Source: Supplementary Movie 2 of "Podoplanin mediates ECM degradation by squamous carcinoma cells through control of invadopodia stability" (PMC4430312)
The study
The authors ask whether podoplanin, a transmembrane glycoprotein often upregulated in squamous cell carcinomas, has any part in invadopodia, the actin-rich projections with which invasive cells degrade extracellular matrix. They use cultured human squamous carcinoma lines, mainly HN5.

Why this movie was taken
To follow podoplanin and the matrix live in the same cells. HN5 cells stably expressing GFP-tagged podoplanin (PDPN-GFP) sit on a thin layer of glutaraldehyde-crosslinked TRITC-gelatin. The basal cell surface is imaged by time-lapse confocal microscopy. Left panel: PDPN-GFP, in grey. Middle: Gelatin-TRITC, in grey; places where gelatin has been degraded lack fluorescence and look dark. Right: merge, PDPN-GFP green and gelatin red. The numbers 1 and 2 mark positions in the field, probably the sites chosen for kymographs. Actin is not shown. The methods give one frame every 30 s for 3 h; this file has 131 frames, so the exact span is unsure. No clock or scale bar is visible.

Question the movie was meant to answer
How do the distribution of podoplanin and the state of the gelatin change over time, and how are they related in place and timing?

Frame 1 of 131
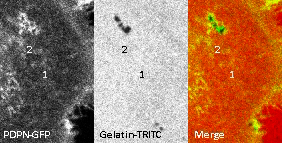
The ventral membrane of an HN5 carcinoma cell is pressed against crosslinked gelatin, where it can build invadopodia. From other work, these have an actin core with cortactin and Tks5, to which the cell delivers the membrane protease MT1-MMP; adhesion and signalling proteins often surround the core as a ring. Podoplanin spans the membrane, and its short cytoplasmic tail binds ezrin and moesin, which link it to actin and can feed into RhoA signalling, so it could plausibly act at these structures. Gelatin loss is a cumulative record: a hole shows that proteolysis happened there, not that it continues. The movie can test whether podoplanin arrives before, with or after matrix loss.

The cell has already digested some matrix. A short chain of holes lies beneath a cluster of enriched PDPN-GFP with hints of small rings, and two fainter pits lie near a podoplanin-rich stretch of the cell margin. The merge exaggerates podoplanin over holes, because gelatin signal is missing there, but the enrichment also shows in the GFP channel alone. Podoplanin also forms a lacy, partly ring-like pattern elsewhere over intact gelatin, so its enrichment need not mean degradation; these could be young or inactive invadopodia, or other membrane structures. Around sites 1 and 2, gelatin is intact and podoplanin mostly diffuse, giving a baseline.

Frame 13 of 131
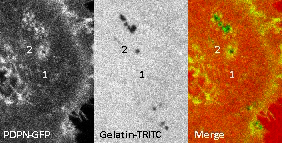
The cell opens a new site of matrix proteolysis beside site 2 and gathers podoplanin around it. The gelatin spot first becomes detectable at about frames 5 to 7, with only a weak, incomplete podoplanin patch. By frames 10 to 13 the hole is darker and a distinct PDPN-GFP ring surrounds it, with less signal at its centre. Matrix loss is therefore detectable before the ring is well formed, although the noise cannot exclude earlier, low-level recruitment. A ring fits podoplanin anchored through ezrin or moesin around a protease-delivering actin core, but actin is not shown.

Two more weak pits appear just inside the lower cell margin, with less obvious podoplanin, so a strong ring is not needed for degradation to begin. The old chain of holes changes little, and its shared shift with the older pits is probably sample drift. On the far side of the cell, podoplanin reorganises into larger loops over intact gelatin, probably a different membrane structure or local lifting of the ventral membrane. Site 1 shows at most a trace dent in the gelatin, little deeper than flaws elsewhere in the layer, and no podoplanin enrichment.

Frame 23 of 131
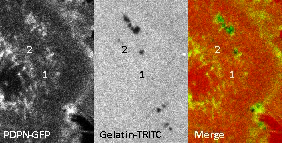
The cell keeps podoplanin around the hole beside site 2 while the hole itself stops growing. In single frames the ring looks smeared at frame 15, ring-like at 17, 19 and 21 and patchy at 23, but this flicker is little larger than that of the podoplanin texture elsewhere. Averaged over a few frames, a ring is present for most of the interval at up to about twice the nearby level, weakening towards frame 23. The hole meanwhile stays almost the same size and depth, so podoplanin enrichment does not track gelatin loss here. The invadopodium may persist with its protease delivery paused, or digestion under it may have reached the depth it can attack; small focus changes could add to the flicker.

The old chain keeps its podoplanin cluster without clearly enlarging, so these sites may have little active proteolysis left. At the lower margin, the larger of the two newer pits roughly doubles in area as podoplanin concentrates over it and the cell edge remodels. On the far side, the podoplanin lattice rearranges quickly around a widening podoplanin-poor area over intact gelatin, probably ventral membrane lifting. Near site 1, a faint podoplanin spot appears around frame 23 without convincing matrix loss, too brief to call recruitment.

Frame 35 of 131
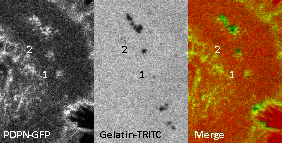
The cell now begins digesting matrix beside site 1: a faint gelatin pit becomes detectable at about frames 34 to 35, just beside or beneath a small, roughly ring-like patch of PDPN-GFP. Podoplanin there stays at background until frame 33 and rises together with the matrix loss, within this sampling and noise. The brief spot at frame 23 lay close by once drift is allowed for, but similar single-frame spots occur over gelatin that stays intact, so it cannot be counted as an early assembly.

Beside site 2, the podoplanin ring fades over several frames from about frame 25, leaves only a weak spot at 27 to 32, and regains signal from frame 33. The hole barely changes until the end of the interval. This is a slower, real loss and return of podoplanin at a marked site, and it falls within a stall in digestion; either the invadopodium partly disassembles there or podoplanin leaves a persisting core.

The lower margin withdraws, leaving thin podoplanin-bearing strands, probably retraction fibres, across the widening gap; the larger pit there elongates slightly. On the far side, podoplanin refills much of the former gap over intact gelatin, as expected if lifted ventral membrane settles again.

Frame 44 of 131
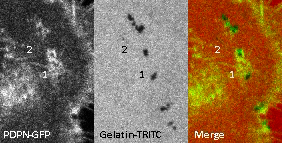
The cell drives matrix proteolysis forward at site 1: within nine frames the barely detectable pit becomes a dark, elongated hole. Podoplanin rises along with it, from near background at frame 33 to about twice the nearby level by frames 40 to 44. The initial patch becomes a ring with a weak centre by about frame 38 and keeps it, although single frames vary. As at site 2, the well-formed ring follows the first detectable gelatin loss, so it more likely accompanies a maturing invadopodium than starts one.

Site 2 regains a strong ring at the same time as its hole resumes growing, to nearly twice its former area. This is the clearest case so far of podoplanin returning when digestion restarts. By frames 43 to 44, podoplanin strands and then a mesh join the two sites over intact gelatin, leaving the site 1 hole at the mesh's edge. The two invadopodia may share a remodelling membrane or cortical actin network, though actin is unseen.

Podoplanin thins over the old chain while its holes persist, consistent with these structures winding down. The lower margin re-spreads over part of the gap, and the far-side lattice becomes a diffuse patch without matrix loss.

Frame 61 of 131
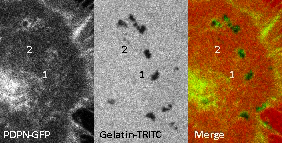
The cell broadens its attack on the matrix, opening several new proteolytic sites while keeping podoplanin at the established ones. A pit inside the lower margin is first detectable around frame 46 with podoplanin still at background there, and gains a weak ring only from about frame 52: matrix loss clearly comes first. Beside the old chain, a pit emerges at frames 52 to 53 amid hazy podoplanin; a small PDPN-GFP ring encloses it by frame 55 and is still there at frame 61 as the hole enlarges. A further small pit appears close to the cell's near margin at about frames 51 to 55, and soon stops deepening as that margin draws in over the matrix.

Between sites 1 and 2, the podoplanin mesh resolves by frame 49 into separate rings, which probably remain around individual invadopodia. Both holes enlarge: site 1 nearly doubles in area and site 2 gains about half. Frame 61 alone shows little podoplanin at site 1, but averaged over the neighbouring frames both rings remain, weaker than before.

The far-side podoplanin patch, long over intact gelatin, now has a pit beneath it, faint at frame 58 and clear at 61. Broad enrichment there preceded degradation by many frames, so it is a poor predictor of when proteolysis starts.

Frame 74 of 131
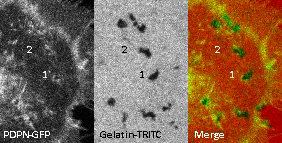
The cell extends its established invadopodia sideways, and its podoplanin rings move with the growing ends. At site 2, podoplanin concentrates on one flank at frames 66 to 70, just where the hole begins a side lobe. At the pit inside the lower margin, a weak ring shifts toward one side by frames 64 to 68 and the hole then spreads that way, though the ring fades by frame 74. At site 1 the ring persists to about frame 74 as the hole broadens modestly. This suggests that proteolysis shifts to adjacent membrane, probably through new or moving cores that carry podoplanin with them; actin is unseen.

The far-side pit darkens steadily. Its broad podoplanin patch thins and breaks up around it, but a podoplanin ring becomes visible at the pit itself from about frames 62 to 68, several frames after matrix loss began. Nearby, an elongated pit appears by frame 70 under a podoplanin loop already visible at about frame 68, so recruitment is not always late.

The pit beside the old chain fills out inside its ring. The cell's podoplanin-rich near margin meanwhile withdraws over the matrix by roughly a ring's diameter since frame 44, and its upper part reaches the chain.

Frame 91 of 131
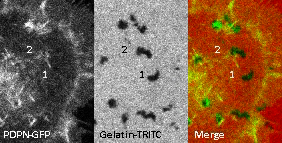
The cell opens another proteolytic site, on its far side level with site 2. Gelatin loss is first detectable at about frame 75 among loose podoplanin arcs, and a PDPN-GFP ring surrounds the pit by about frame 78. The ring stays there in short averages while the pit darkens and enlarges, although single frames smear it. Ring formation thus again coincides with or slightly follows detectable matrix loss. A second small pit appears at the far edge of the field.

Site 1 loses its ring after frame 77 and stays near background from about frame 80, its hole growing only slightly: longer quiescence or disassembly. Site 2 extends its side lobe, and podoplanin sits on the advancing flank, brightest around frames 88 to 91, while the older end of the hole has fallen to background. The pit inside the lower margin does the same: its ring sits around the lobe that is spreading, not around the older part. Podoplanin therefore follows the part of a hole that is still growing.

At the old chain, podoplanin surges from about frame 72 to 77, yet the chain barely enlarges; only its neighbouring pit rounds out slightly. The withdrawn cell margin now lies there, so this probably reflects margin membrane more than renewed proteolysis.

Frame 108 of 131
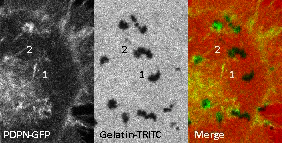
The cell now extends existing degradation sites rather than opening clear new ones. Beside site 2, the hole gains mainly on one flank, filling out into an arch by frame 102. Podoplanin there is weaker than before and looks patchy in single frames, but it is still concentrated as a small patch or partial ring at that flank, with background levels over the older end. Proteolysis probably continues through an invadopodium that shifts along the hole's edge. Site 1 stays near background and its hole barely changes, strengthening the case for lasting quiescence.

At the pit inside the lower margin, a podoplanin ring stays around the outer lobe, strong by frames 96 to 100 and still present at 108, as that lobe enlarges by about a quarter; the older lobe has none and does not grow. On the far side, the established pits also keep rings in short averages and enlarge by roughly a quarter, so these are active sites.

Podoplanin beside the old chain stays strong without matching enlargement, as expected if it belongs to the nearby margin. Short podoplanin rods come and go over intact gelatin, probably ventral membrane folds or protrusions, not degradation sites.

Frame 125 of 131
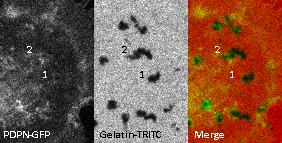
The cell again extends proteolysis beside site 2, now toward the far side. The arch puts out a narrow tail: its base grows through the interval and its tip becomes detectable at about frame 121 and clear at 125. Podoplanin builds up at this flank between about frames 116 and 120, so it appears with or slightly before the tip, and stays there at frame 125 as a partial ring and spots at well above the level over the older arch. Part of the patch lies over intact gelatin just beyond the tail. This fits an invadopodium moving or re-forming at the edge of an old hole, with podoplanin marking where it is heading.

Podoplanin falls over the old chain by frame 125, after a partial recovery at 119, while the holes stay almost unchanged; the earlier enrichment was probably membrane of the passing margin. The pit inside the lower margin keeps a ring around its outer lobe, with little growth. At site 1 a small ring appears briefly around frames 119 to 121 without enlarging the hole, so a ring does not always bring detectable digestion.

The cell's lower margin loses its strands and becomes a smooth, podoplanin-rimmed edge, probably as retraction fibres detach or the edge re-spreads.

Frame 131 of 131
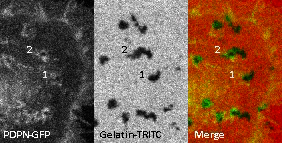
The cell holds a podoplanin ring at site 2 over the flank that was degrading most recently. Single frames show it as a spot at frame 126, blurred at 127, a cap at 128 and a ring with a weak centre at 131; averaged over a few frames it is one ring over the base of the tail. The tail fills in only slightly, so the ring sits over gelatin that was already being lost. Site 1 regains faint podoplanin at its near edge without clear growth. The outer lobe of the pit inside the lower margin keeps a strengthening ring, and the pit beside the old chain a weak one, without clear enlargement.

The lower margin was smooth only briefly: fine strands span its gap again from about frame 126, so the edge is still alternating between withdrawal and spreading. The near margin, which had withdrawn over the matrix, has edged outward a little.

Over the movie, degraded area in the field grows about eightfold, while podoplanin rings stay for tens of frames and shift toward whichever end of a hole is growing. They usually appear with or after detectable degradation, suggesting recruitment to maturing invadopodia rather than initiation. Localisation alone cannot show what podoplanin does there; that needs knockdown and an actin marker.

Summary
The HN5 cell digests gelatin at discrete points on its ventral membrane, presumably at invadopodia, whose actin cores would deliver proteases such as MT1-MMP. Each hole records past proteolysis, while PDPN-GFP shows where podoplanin is at that moment. Times are frame numbers: 131 frames span about 65 min at 30 s per frame, or 3 h if the file is subsampled.

At frame 1 the cell had a short chain of holes and two faint pits. It opened a site beside site 2 (frames 5–13) and another beside site 1 (34–44). More appeared inside the lower margin (from 5 and 46), beside the old chain (52), near the cell's near edge (51), on the far side (58 and 70) and level with site 2 (75). From about frame 91 the cell mainly extended existing holes, most clearly at site 2, which became an arch with a tail. Degraded area grew about eightfold. Podoplanin rings lasted for tens of frames and moved with the growing ends. Site 1 lost its ring by about frame 80 and then barely grew. Relative to the matrix, the cell's near margin withdrew until about frame 100 and then edged out slightly.

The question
The movie answers this partly. Podoplanin forms rings around degrading sites, and gelatin loss accumulates. Well-formed rings usually follow or coincide with detectable loss: at site 2 the pit shows at frame 5 and the ring by 10–13; at site 1, pit and patch at 34–35 and a ring at 38; inside the lower margin, 46 then about 52; level with site 2, 75 then 78. This favours recruitment to existing, maturing invadopodia over initiation. A companion movie of HN5 cells with an actin marker agrees: one actin core is present from the start but gains clear podoplanin only late, after about frame 85 of 130. Exceptions weaken a strict order: broad enrichment long preceded the far-side pit, a podoplanin loop was no later than the elongated pit near it, and podoplanin reached the site 2 tail with or just before its tip. Faint early digestion could be missed, actin is unseen here, and localisation does not establish function.

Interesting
First, podoplanin marks the part of a hole that is still growing. At site 2 in frames 80–131 it was about 1.5 times as high over newly lost gelatin as over the older hole. I am confident of this and moderately confident that it reflects moving or newly formed cores. Tracking Tks5 and MT1-MMP, with and without podoplanin knockdown, would test it.

Second, rings fade and return slowly as well as flickering. Frame-to-frame flicker is barely above that of podoplanin texture elsewhere and should not be read as cycling, but the fade at site 2 (about 25–33) and its return as the hole resumed growth look real. Four actin cores in the companion movie last throughout while their podoplanin varies, so exchange around a lasting core is plausible. FRAP with an actin marker would test this.

Third, podoplanin also forms lattices, patches and short rods over intact gelatin (far side, 1–53; rods near frame 108). These are probably membrane folds, lifting or cortical actin structures; I am only moderately sure. A membrane marker, TIRF or interference reflection imaging, and an ezrin-binding mutant could distinguish them.

